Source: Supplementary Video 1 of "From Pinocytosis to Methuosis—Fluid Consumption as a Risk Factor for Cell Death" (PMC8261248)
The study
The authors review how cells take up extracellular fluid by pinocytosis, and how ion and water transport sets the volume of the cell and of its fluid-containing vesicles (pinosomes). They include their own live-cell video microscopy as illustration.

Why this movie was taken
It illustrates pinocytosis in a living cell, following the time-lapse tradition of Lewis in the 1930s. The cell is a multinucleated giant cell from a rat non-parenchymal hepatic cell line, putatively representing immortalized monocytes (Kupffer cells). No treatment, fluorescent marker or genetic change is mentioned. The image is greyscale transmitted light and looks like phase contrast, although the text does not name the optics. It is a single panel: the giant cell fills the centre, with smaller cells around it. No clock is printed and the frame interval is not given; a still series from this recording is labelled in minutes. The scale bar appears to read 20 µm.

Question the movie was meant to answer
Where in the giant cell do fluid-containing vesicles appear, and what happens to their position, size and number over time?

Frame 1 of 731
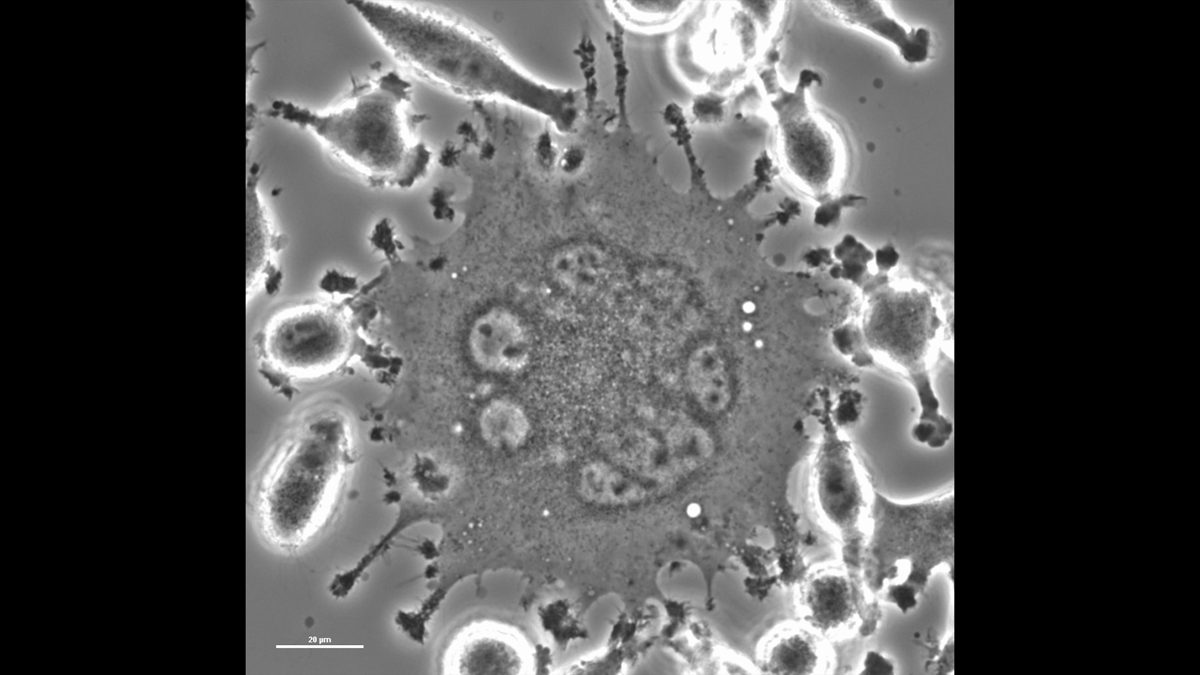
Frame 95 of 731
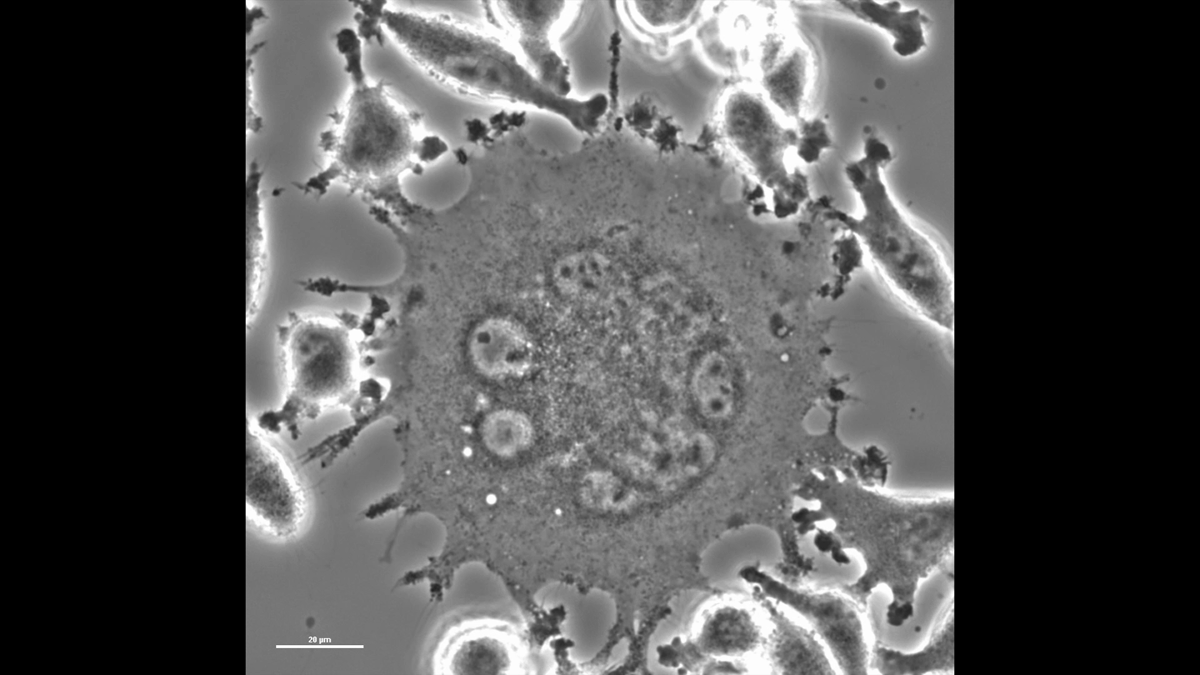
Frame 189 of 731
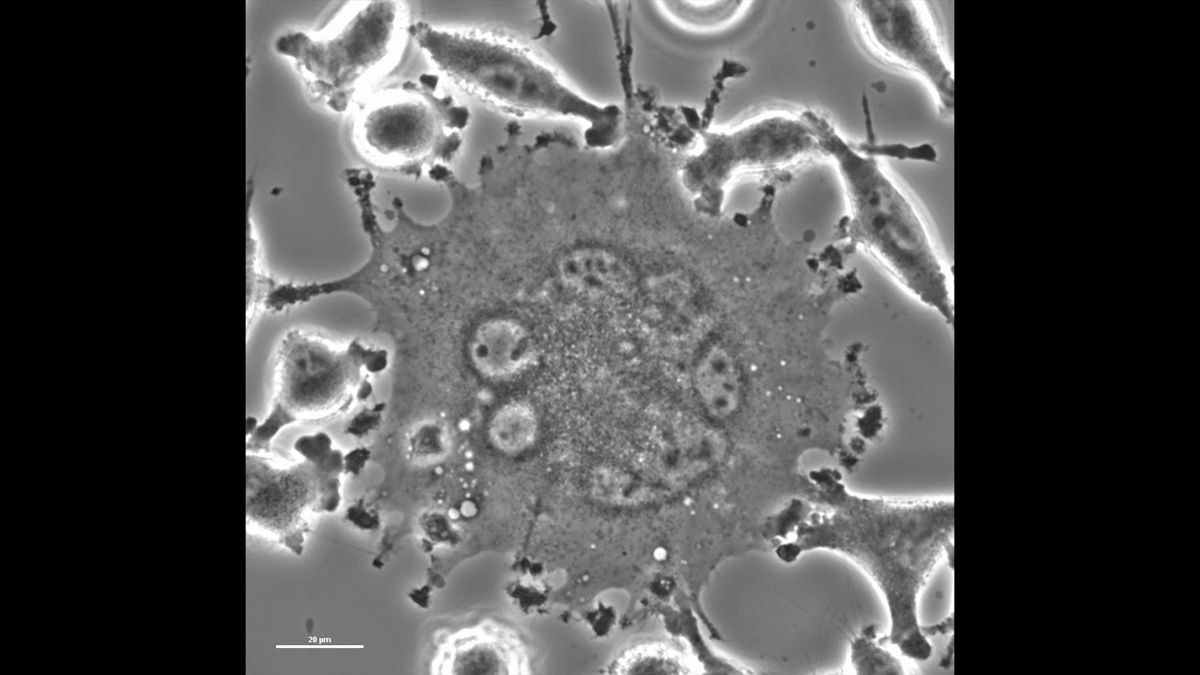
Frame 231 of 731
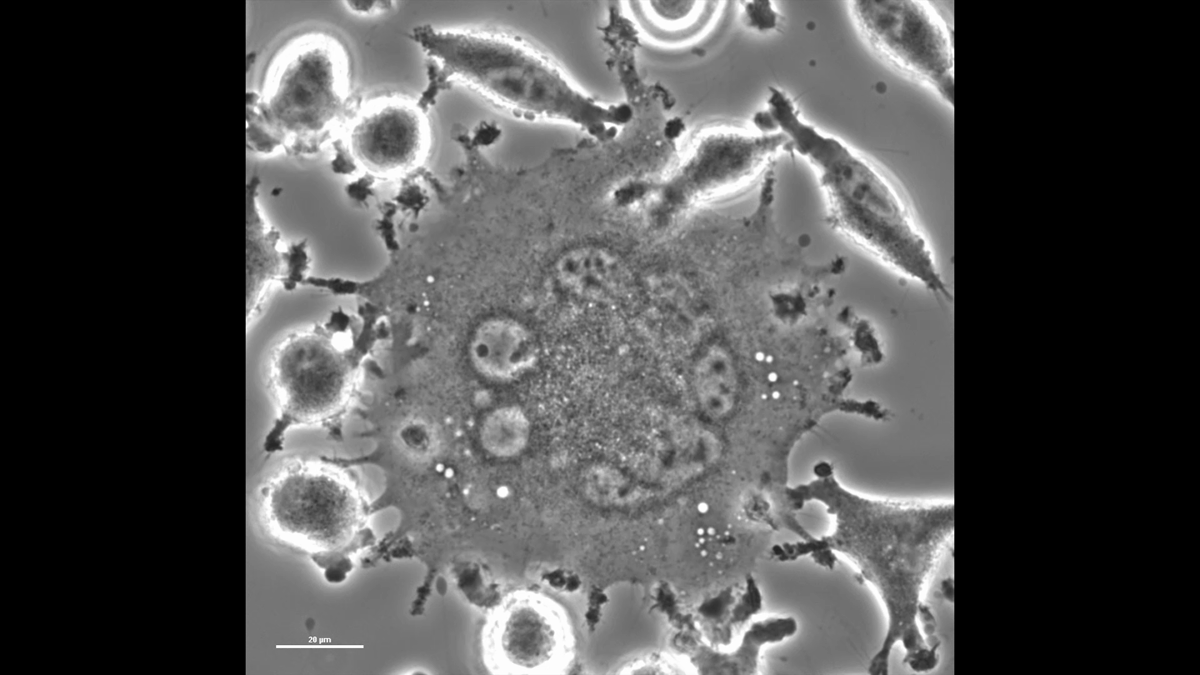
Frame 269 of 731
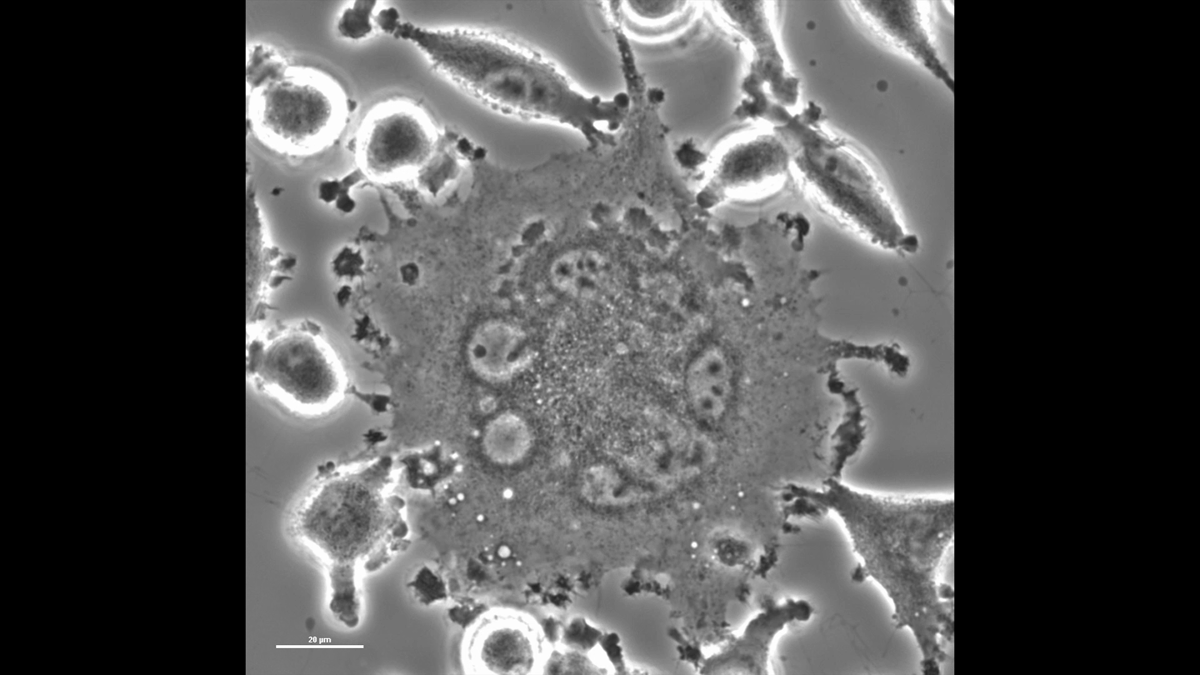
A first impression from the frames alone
One uptake patch persists from the first frame to the last, far longer than any single cup. Seen: ruffles or rings recur in this small region at about frames 1, 21, 42, 84, 146, 167, 188, 209, 229, 250, 269, 313, 333, 373, 396, 479, 562, 645 and 729. Most fall within a patch about 15-20 µm across, although the margin, neighbours and vesicles all change and a quiet spell follows frame 433. Each cup lasts only a few to about a dozen frames, so the patch outlasts the machinery of any one cup. Inference: something slower marks the site, such as a local phosphoinositide or Rac state, an adhesion or cortex pattern, or cell thickness set by the nearby nuclei. The close-up was chosen on this region, so its prominence is partly selection.

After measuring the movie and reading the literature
A favoured drinking site, but not the only one
In one giant cell filmed for about three hours, 16 of 70 fluid-swallowing cups formed in one corner, a modest excess that does not clearly stand out once the cell's whole active rim is taken into account, and returns to one place are already known for such ruffles.

The tests that would establish a marked uptake site either failed or cannot be run. No reporter and no second cell exist here, so local memory is untested. Return times fit a memoryless process (16 events, p=0.34), and in a whole-cell search within the active arc the busiest spot is ordinary (p=0.40). What remains is a modest, post hoc excess in one cell.

What is seen is clear. The 731 frames contain 195 distinct images, about one per minute by comparison with Figure 1 (timing inferred). Throughout the movie, with quiet spells, dark ruffles or rings form in the lower-left sheet, often leave bright vesicles, and disappear. Of 155 dark transients segmented over the sheet, 70 were accepted as discrete cups or ruffles from shuffled, unlabelled crops. Sixteen of the 70 fall in the patch. An 18 um disc holds 11 of 70, against 2.1 expected by area, 2.8 with depth matched and 4.2 with depth and active arc matched (p=0.003). Merging close repeats gives 7 of 52 against 3.3 (p=0.041). Because the disc was placed where the first reader had already looked, these values overstate the evidence.

Nor is persistence unique. Four 30-degree sectors beyond the patch core hold 9, 9, 9 and 11 events, each spread over 7 of 10 time deciles; one of them partly overlaps the patch. The upper-left arc is nearly silent (1 of 70). The patch's mean position shifts about 6 um between halves.

I tested two simple causes. Corridor width does not significantly predict cup density over 12 sectors (rho -0.31, p=0.32), and the patch sheet was larger than usual before events, the opposite of confinement. Neighbour halo was not raised before events (1102 against 1230 px). Neither is supported, though both are weak tests. The best reading is recurrent dorsal ruffling over a broad active arc, with the patch as its densest spot.

Return of dorsal ruffles to one position is already published: in fibroblasts in regions bounded by nucleus and edge (PMC4289068), and in RAB35-expressing cells about every 20 minutes (PMC5902610). The source paper's Figure 1 shows one return at another part of the rim; Figures 2 and 3 are schemes. Video 2 is also the right-hand rim and cannot test the patch. What is left as new is a count in one putative Kupffer giant cell over about three hours.

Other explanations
1. Local memory (PIP3, Rac, cortex, adhesion) marking the site. Cannot be run here: no reporter or second cell. For: excess at the named site (p=0.003). Against: memoryless returns, 6 um shift, no stand-out in the whole-cell search within the active arc. Likelihood 0.2.
2. Narrow nucleus-to-edge corridor confining excitable ruffles. I favoured this earlier; the test came out against it. Across 12 sectors width does not significantly predict cup density (rho -0.31, p=0.32) or count (rho -0.12, p=0.71); across 18 sectors rho -0.12 and -0.02; within the active arc density rho -0.33 (p=0.42). The patch sheet was larger than usual, not smaller, just before events (98.97th percentile of circular shifts). The adjoining 240-270 corridor, equally narrow (18.8 um), has 1 of 70 events. For: the patch direction is among the narrowest (18.5 um). With so few sectors a weak effect is not excluded. Likelihood 0.12.
3. Neighbouring cells trigger it. Bright halo near the patch is no greater before events than by circular shift (1102 against 1230 px; 61% of shifts as high). Halo is only a proxy for contact. Likelihood 0.08.
4. Artefact of repeated frames, drift or halos. Repeats do not create cups, drift is at most about 12 px, and accepted crops were inspected. As the source of all the cups, near zero; selection bias in the excess is a live concern. Likelihood 0.05.

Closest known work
PMC4289068 (opened), nearest: in fibroblasts, circular dorsal ruffles re-appear at the same position in small regions between nucleus and edge, with typical intervals of 5-6 min and well-defined frequency. Same: repeated dorsal ruffles at one site over minutes. Different: regular there, irregular here; their geometric dependence was not reproduced here.
PMC5902610 (opened, passages): RAB35-expressing mouse fibroblasts show recurrent ruffles forming repeatedly in the same location, about every 20 min, imaged for 1 h. Same: return to one location. Different: transgene-driven and oscillatory.
PMC7616836 (opened, passages): Dictyostelium cups move, split, fuse and fade; no fixed site in the passages read.
PMC5481797 and PMC5154761: abstracts only, bistable fronts and signalling patches behind single ruffles or cups.
What is left as new: a count in one putative Kupffer giant cell over about 3 h, with visible vesicle formation and irregular returns.

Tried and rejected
Corridor geometry as the cause, tested and not supported. Neighbour contact, tested by halo proxy and not supported. Whole-field dark-transient map, swamped by neighbours and margin. Shallow depths (3-7 um), mixed with marginal ruffles. A mask-free annulus ranked 210-240 degrees highest (4.3% dark at 0.7-6.8 um, next 2.2%), but neighbour bodies may enter it and it favours narrow corridors; bout counts in it gave only 6 for 210-240 (5 in the first half, 1 in the second, as activity merges) against 12 for 180-210 and 12 for 240-270. First null script failed on an indexing error. The catalogue misses some lower-left cups next to halos (e.g. frames 269, 317, 387, 479). One reader scored once, having already seen this region, so blinding is partial. Tests that cannot be run: PIP3, Rac or actin reporters in quiet spells; a second cell.

